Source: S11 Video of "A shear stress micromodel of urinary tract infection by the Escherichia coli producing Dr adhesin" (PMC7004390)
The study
The authors pass suspensions of E. coli through a parallel-plate flow chamber over human T24 bladder cells or a collagen coating, and test how fluid shear stress and the shape of the cell surface affect bacterial adherence.

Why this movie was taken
It looks at an overgrown T24 layer, in which some host cells bud from the surface, at a high shear stress (1.15 pN/µm²). Two runs are shown one after the other. The first (about 6 s of video, labelled E.coli AAEC191/Dr-stop/GFP) is the negative control, bacteria that make no Dr fimbriae; a white circle marks a "detaching cell". The second (labelled E.coli AAEC191/Dr/GFP) uses bacteria with Dr fimbriae, which bind the receptor DAF on T24 cells. Both strains lack type 1 pili and carry GFP (bright green); T24 cells appear as grey-green relief. Exposure was set so that floating bacteria blur out and surface-bound ones show as spots. Played 3 times faster than real time; no clock. Scale bar 50 µm.

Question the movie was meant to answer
What happens to host cells that come loose under flow, and to the bacteria around them, with and without Dr fimbriae?

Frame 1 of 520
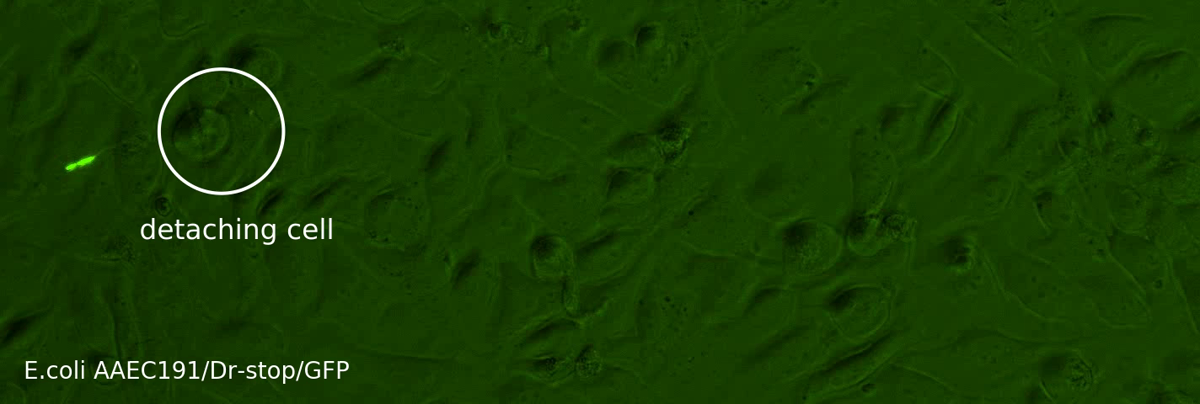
An overgrown layer of T24 bladder carcinoma cells is facing flow at 1.15 pN/µm², carrying E. coli that cannot make Dr fimbriae. Each T24 cell is held by adhesions to the substrate and its neighbours. In an overcrowded layer some cells round up and bud from the surface, which probably leaves them with less anchorage while exposing them to faster fluid and more drag. Shedding of urothelial cells is known to help clear attached bacteria from the bladder.

Dr fimbriae normally bind DAF, a complement regulator tethered to the T24 membrane by a lipid anchor. The Dr-stop bacteria lack that link and also lack type 1 pili, so this run tests how the layer and any bacteria behave without either adhesin.

At the start, most T24 cells are spread and closely packed, with rounded cells raised among them. The circled cell is one of these and is still in place. GFP marks just one sharp, two-lobed body near it, probably a dividing bacterium or a pair. Its sharpness suggests it is at the surface, perhaps held nonspecifically or lodged in the relief, but one frame cannot show whether it stays. The rest of the layer carries no obvious bound bacteria, as expected without Dr fimbriae.

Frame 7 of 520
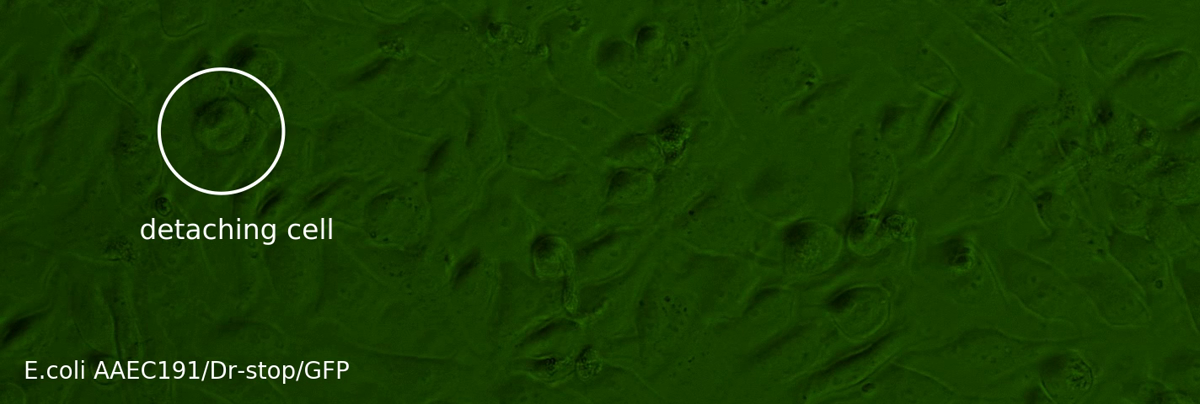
The circled T24 cell is losing its hold on the layer and starting to give way to the flow. At first it barely shifts, then it slips faster, ending roughly a third of its diameter from where it started and with a more compact outline. Its neighbours stay put under the same flow, so its own anchorage is failing. Crawling is far too slow for this. More likely, fluid drag on the raised cell is breaking its remaining adhesions, and each bond lost puts more load on the rest, which would explain the acceleration. It may still be tethered, since it has not left.

The earlier reading of a surface-held, probably dividing bacterium now looks doubtful. It was gone by the next frame, so it had at most a brief contact, and its long two-lobed shape may be partly motion smear. No GFP-marked bacterium is retained here, consistent with Dr-stop cells having no DAF-binding adhesin.

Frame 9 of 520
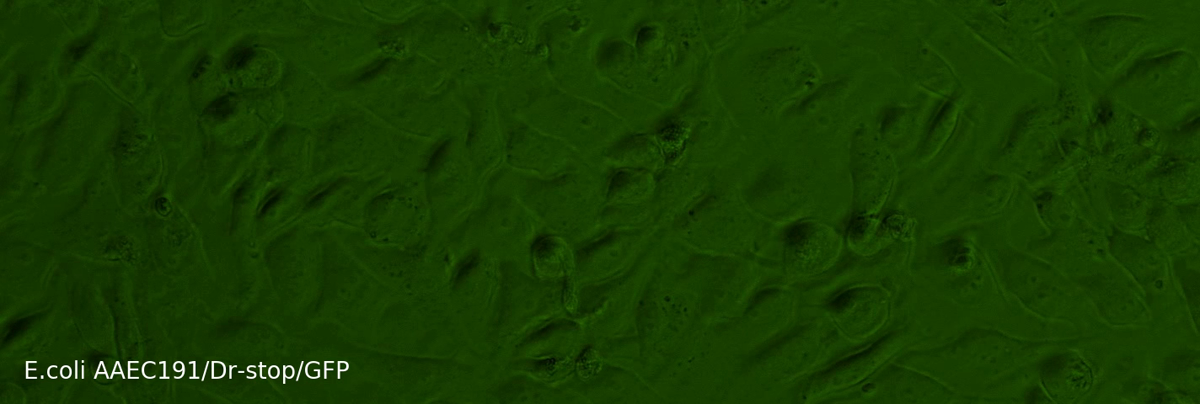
The circled T24 cell has not left: it is now moving off its site but is still held against the layer. It slips about another 4-5 µm downstream and slightly across the flow, and its crisp rim softens while its shaded, rounded body stays visible. The softer rim probably means that the cell is tilting, lifting or beginning to turn out of the focal plane as more of its bonds fail. The last frame repeats the one before, so it adds no further time.

A low T24 cell with a thin outline is being uncovered beneath and beside it, and the layer shows no bare gap. The moving cell was therefore probably lying on top of other cells, as expected in an overgrown culture. That would refine my first note: the bonds being broken are probably mainly cell-to-cell contacts rather than anchorage to the substrate. The surrounding cells hold their positions, so the failure is local.

No GFP-marked bacterium appears on the uncovered surface, consistent with the absence of DAF-binding fimbriae, though this interval is too short to test capture there.

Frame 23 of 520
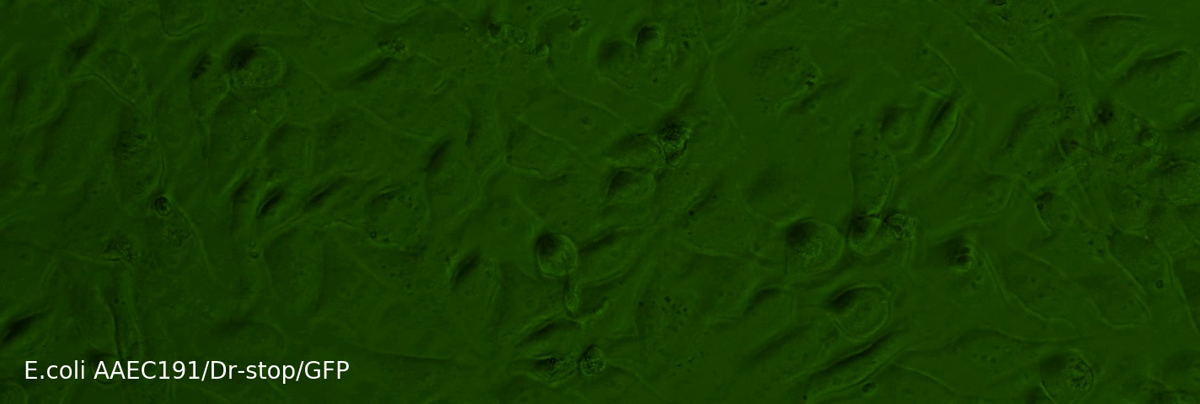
The circled T24 cell now creeps across the layer and is then carried off. It regains a sharp, rounded outline about 24 µm across, passes a bud that stays attached, and travels roughly 40 µm in about 7 s, near 6 µm/s. Within a single frame step it is then gone. At this shear, fluid at the height of the cell's centre should move at around 10 mm/s, if the medium is about as viscous as water. The cell is therefore slower by more than a thousandfold, so contacts or tethers to the layer must still be holding it back. Its shading and focus change as it goes, once blurring and then sharpening, which suits rolling or hopping over the relief but does not prove either. Final loss probably came when the last of these bonds failed. A loosened cell can thus drag along the layer briefly without any Dr fimbriae.

A low T24 cell with an unchanged outline is left uncovered, supporting detachment from the top of an overgrown layer. The neighbouring bud holds on, so anchorage varies from cell to cell.

One GFP-marked bacterium shows at the moving cell's lower edge in a single frame and is gone in the next. The faint fixed speck at the site was there beforehand and is probably a granule. No bacterium is clearly captured, as expected without Dr fimbriae.

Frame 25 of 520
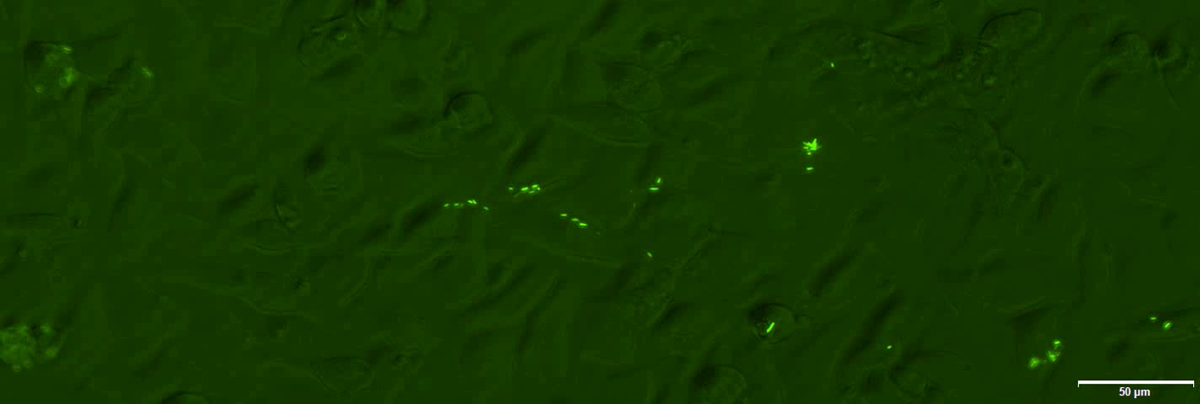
The movie has moved to the second run, on a different T24 layer, so nothing here grew out of the earlier scene. Dr-fimbriated E. coli now appear to be held on the host cells under the same high shear. Sharp GFP-marked rods lie on the layer in short rows and small groups, including a tight star-shaped cluster, where the Dr-stop run showed no clear retention. This is what DAF binding predicts: many fimbriae per bacterium could share the drag. One frame cannot yet show that they stay put.

Binding is patchy, with most spread cells bare. Uneven DAF, locally slowed flow around the relief, or bacteria arriving or dividing as groups could each explain this. One rod sits on a small rounded cell. Two cell-sized patches carry many softer GFP signals, probably bacteria coating raised cells above the focal plane. If such heavily loaded cells shed, they would take their bacteria with them.

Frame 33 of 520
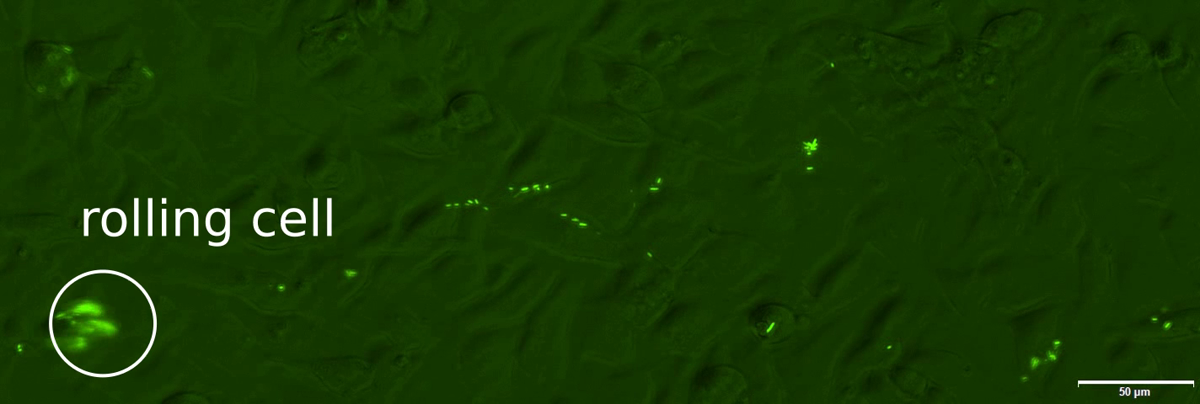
A T24 cell carrying many Dr-fimbriated E. coli gives way to the flow and takes its bacteria with it, as the last note anticipated. At first it only creeps, its front advancing about 3 µm over several frames, while a sharp bacterium appears on its top edge and moves with it. Then it abruptly moves downstream by about a cell diameter, its GFP signal drawn into streaks along the flow, probably smeared by its speed. The label calls it rolling. Bacteria around its surface could bind DAF on cells below, and such adhesive bridges would favour rolling over being swept away. The streaks alone do not prove rotation, and the last frame only repeats the one before, so it does not show a stop. Because the cell enters at the edge of view, it may have come loose here or already been moving from farther upstream.

A bright pair remains where the cell sat, either left by it or hidden beneath it. Farther downstream, one bacterium attached before the cell moved, and another drifted a little along the layer beside it; their source is unclear. The established groups keep their places, now supporting firm Dr-mediated holding.

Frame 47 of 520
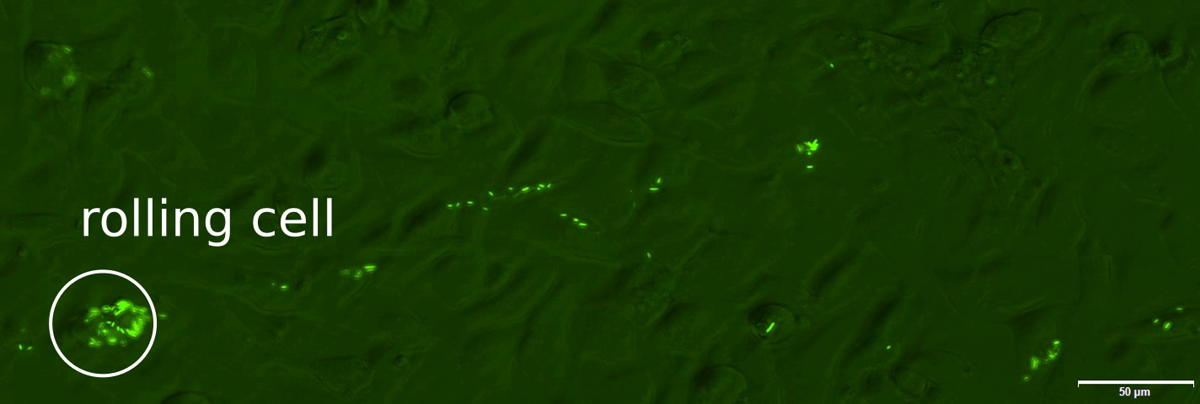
The bacteria-coated T24 cell is caught again by the layer instead of being lost to the flow like the cell shed in the Dr-stop run. After its fast jump it brakes sharply, and the streaks resolve into many separate GFP-marked rods. It then creeps only a few micrometres downstream. Its leading and trailing edges advance while a row of sharp rods within its outline appears to stay nearly in place. Those rods are probably at the contact with cells below, where fimbriae could bridge to DAF. New bonds at the front replacing those breaking behind would produce slow rolling, though full rotation isn't visible. More rods sharpen as it settles, by rotation, focus or fresh capture.

The pair upstream stays after the cell moves on, so it was probably left on the layer, and its members now separate. Single bacteria lodge just ahead of the cell and join groups farther downstream, either newly arrived from the fluid or released from the cell.

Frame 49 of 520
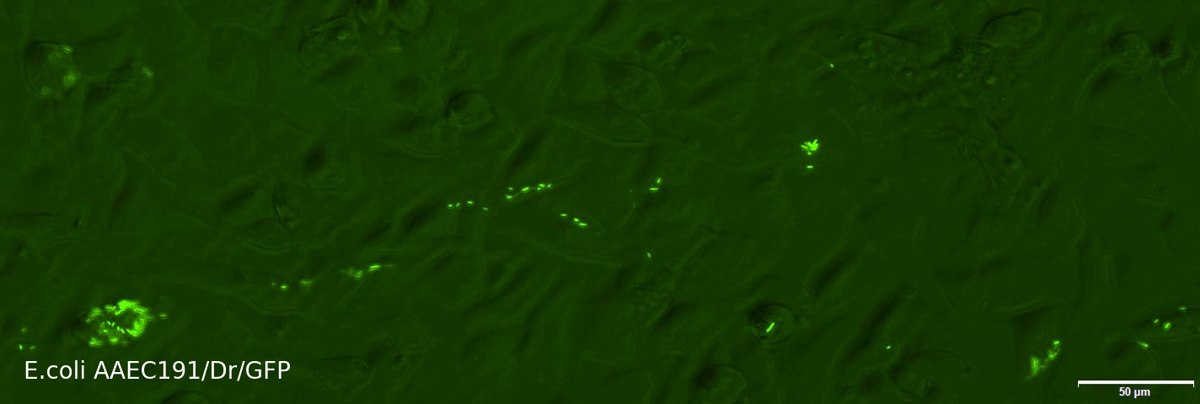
The bacteria-coated T24 cell has almost stopped, still under flow. Its outline barely advances, the row of sharp rods beneath or within it keeps its arrangement, and the single bacterium just ahead remains there. The rolling in my last note has thus slowed to a pause or an arrest. More rods come into focus along the row, so the cell is probably settling onto the layer. That would bring more fimbriae within reach of DAF on the cells below, enough to balance the drag, although two frames cannot exclude slow creep.

Elsewhere, Dr-fimbriated bacteria keep joining established groups. In the long row, one rod seems to shift several micrometres downstream and come to rest beside the others, as if stepping between bonds, although loss of one rod and capture of another would look the same. Soft or sharp new signals also appear beside the groups downstream of the cell and near the far downstream group. Attached neighbours may slow local flow and favour this capture, or the bacteria may have come off the rolled cell.

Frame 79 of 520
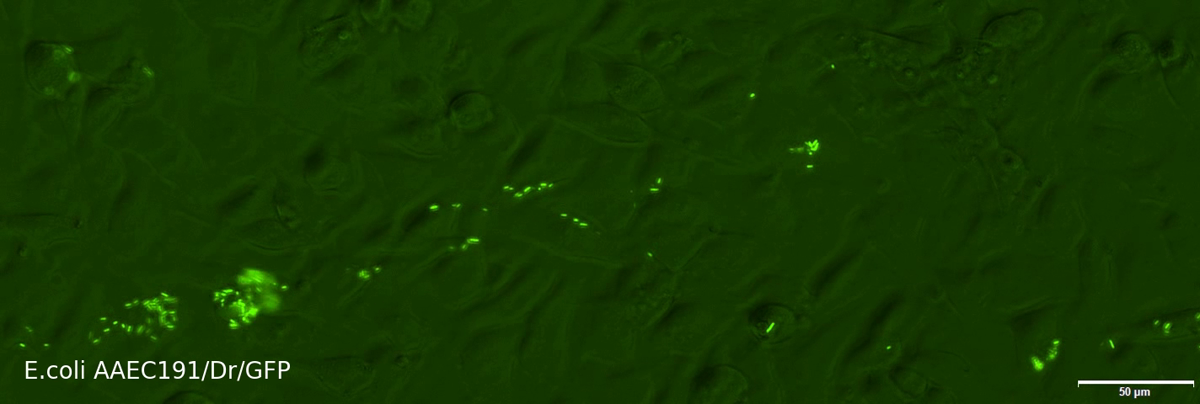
The bacteria-coated T24 cell is rolling in a stop-and-go manner and peeling away from some of its bacteria, so the near-arrest in my last note was only a pause. After holding briefly, it jumps about a cell diameter downstream, creeps several micrometres while rods at its front sharpen, then jumps again. Its leading part is now blurred, probably lifted above focus, while sharp rods at its rear suggest lingering contact.

A patch of sharp rods stays on the layer through the creep and second jump, including a row much like the one I placed at the contact. These rods were probably bridged to DAF on both surfaces and kept their hold below. Capture from the fluid could add some. The bare gap after the second jump suggests transfer depends on contact time or local bonds.

Farther downstream, a bacterium or pair leaves a group, travels tens of micrometres in small steps and slows to a stop, as expected if successive Dr–DAF bonds break and re-form.

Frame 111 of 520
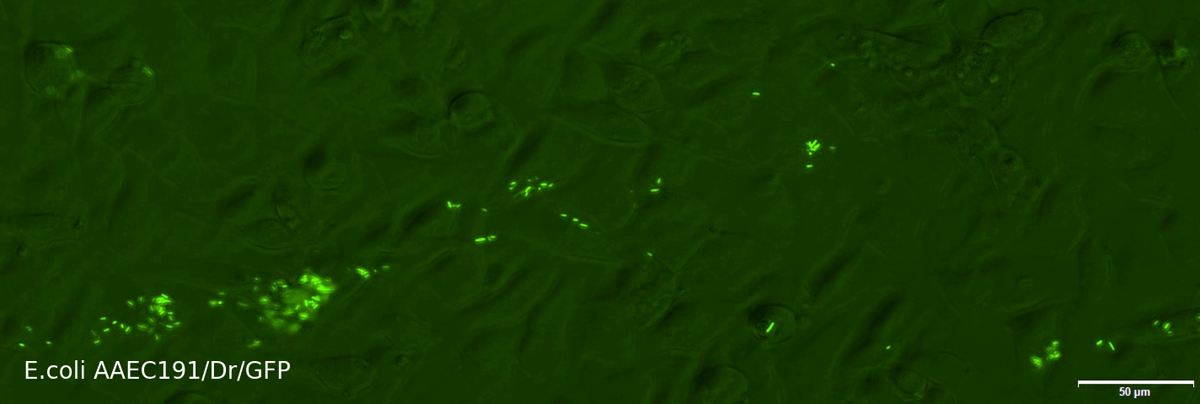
The bacteria-coated T24 cell now moves by slow, steady creep instead of jumps, and its coat gives the first good sign of rolling. Its front and rear both advance, by about 15-20 µm in all, so the body keeps roughly the same length. Individual rods within the outline, however, move at very different speeds at the same time: a few hardly move, many drift at a few tenths of a micrometre per second, and some reach 0.8-0.9 µm/s. In a cell sliding as a rigid whole they would all move together. In a rolling cell, rods at the contact are held by their Dr–DAF bonds while those higher up are carried fastest. A soft cell that shears or stretches over held rods could look similar.

The blurred front sharpens, suggesting that the part I thought was lifted is coming down onto the layer. Near the end the rear rods soften while the front stays sharp, as if the rear were being lifted in turn.

A few rods stay where the rear had been, probably because their bonds to the layer outlast those to the rolling cell. One may instead have stepped downstream from the older patch, which otherwise holds its place, supporting stable transfer.

Farther downstream, single rods slip several micrometres and stop, some beside neighbours, so Dr-mediated binding slows bacteria without fixing all of them.

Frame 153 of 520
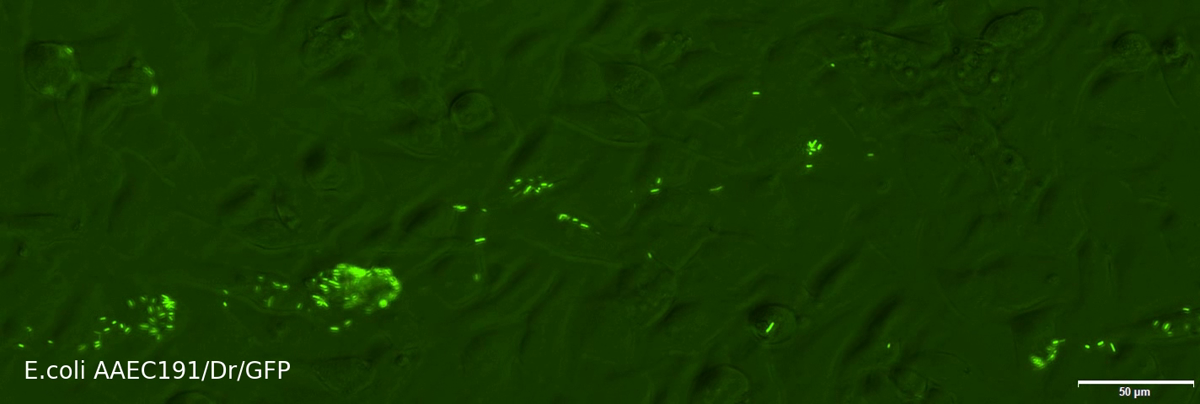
The bacteria-coated T24 cell completes another cycle of release and recapture. Its rear gives way abruptly and the cell shifts about half a diameter downstream. A row of sharp rods at the new rear then holds almost still while the front gains roughly another 10 µm. Dr–DAF bonds in that row probably carry the drag while the rest pivots or stretches beyond it. The front first appears as a blurred ring of bacteria around a dark centre, then its rim sharpens. This suggests a raised, rounded part coming down toward the layer. Rotation fits, but a soft cell extending over a held rear would look similar.

The cell leaves a few fixed rods behind, so transfer continues. Its front also passes over bacteria already attached ahead, which could add adhesive bridges beneath it.

Elsewhere, one rod creeps downstream into an established row, and another slides away from a small group, while the older patch stays largely in place. Dr-mediated attachment thus ranges from firm holding to slow movement along the layer.

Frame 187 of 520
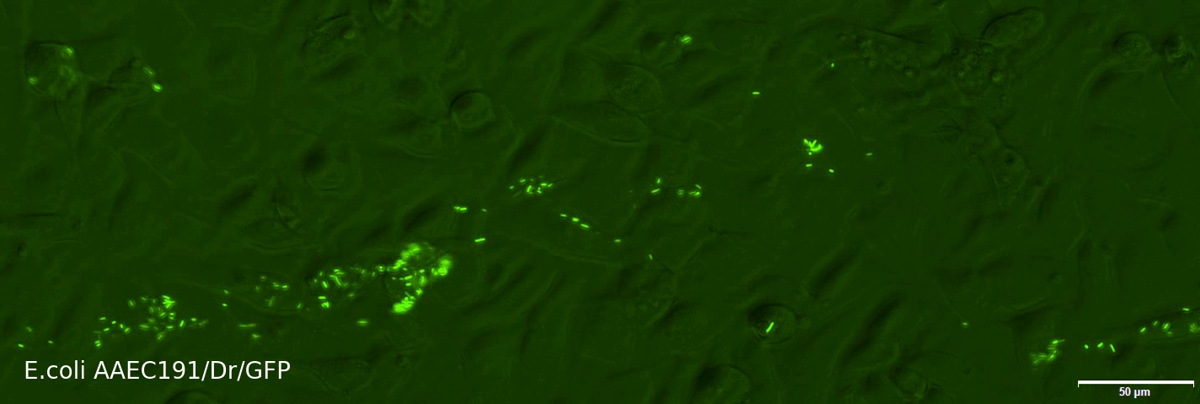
The bacteria-coated T24 cell stalls, then rolls or peels away from its rear contact, leaving many Dr-fimbriated E. coli behind. Its front first gains only a few micrometres while the rear rods hold. The blurred body then shifts forward, and the front gains another 15-20 µm. Most of the rear row stays fixed on the layer, so those rods were probably bridges whose bonds to the cell failed before those to the layer. A thin line of rods still joins this patch to the cell, either a fresh trail or bacteria on a stretched tether. The sharpening of the blurred leading part supports rolling, though stretching remains possible.

Each cycle thus seeds a new patch along the cell's path, while the oldest patch persists and gains a few rods at its downstream edge, captured from the flow or shed nearby. Elsewhere, a bacterium or pair lodges near a T24 cell and creeps about 5 µm, and another pauses just upstream of the star-shaped cluster before apparently joining it, as expected for bonds that break and re-form.

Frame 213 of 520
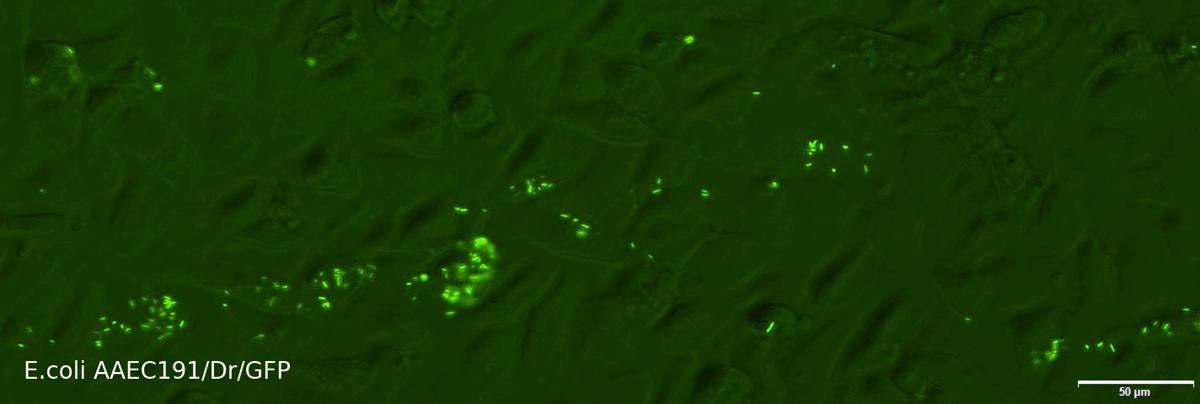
The bacteria-coated T24 cell makes another cycle of slow advance and rear release, but this time it leaves few bacteria behind. Its front gains about 20 µm in small steps, while a row of sharp rods at its rear barely moves and more rods sharpen toward its middle. New Dr-DAF contacts are therefore probably forming beneath the body before the rear ones fail. Then the rear lets go, moving some 15 µm downstream. Only a few bacteria remain just behind, so most of these contacts probably broke on the layer side or formed too recently to hold. The earlier, denser patches persist upstream.

The front also reaches a rod already held on the layer, which is then indistinguishable from the coat, either overrun or picked up.

Away from the cell, the star-shaped cluster loosens, with rods now lodged just downstream, probably members that slipped and rebound, though fresh capture is possible. A single bacterium also settles upstream of it.

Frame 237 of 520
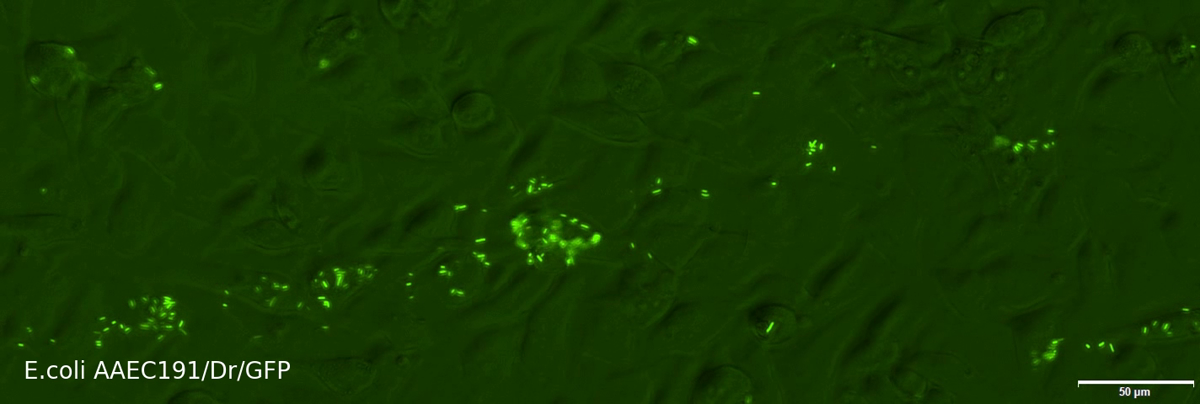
The bacteria-coated T24 cell rolls or pivots about 35 µm downstream and slantwise across the layer, again seeding bacteria along its path. A lower, blurred part of its coat swings out ahead of a rounder body studded with sharp rods, then reaches the end of a row already held on the layer. This leading part is probably a lobe or second cell in the aggregate lifting off and being swept round by drag while Dr-DAF bonds hold the rest. That row stays in place.

Transfer is clearer here: several rods and pairs inside the cell's footprint remain fixed as the body moves past and exposes them. Their bonds to the layer probably outlasted those to the rolling cell. One exposed rod was not transferred, however. It is the rod the front reached last time, still at exactly the same spot on the layer, so it was overrun rather than picked up.

The rods I described as rebound below the star-shaped cluster were held only temporarily. They slide downstream in turn and largely disappear, while a new group builds tens of micrometres farther on, over granular, uneven relief. Some probably joined it, but its first members arrived earlier, so other sources contribute too.

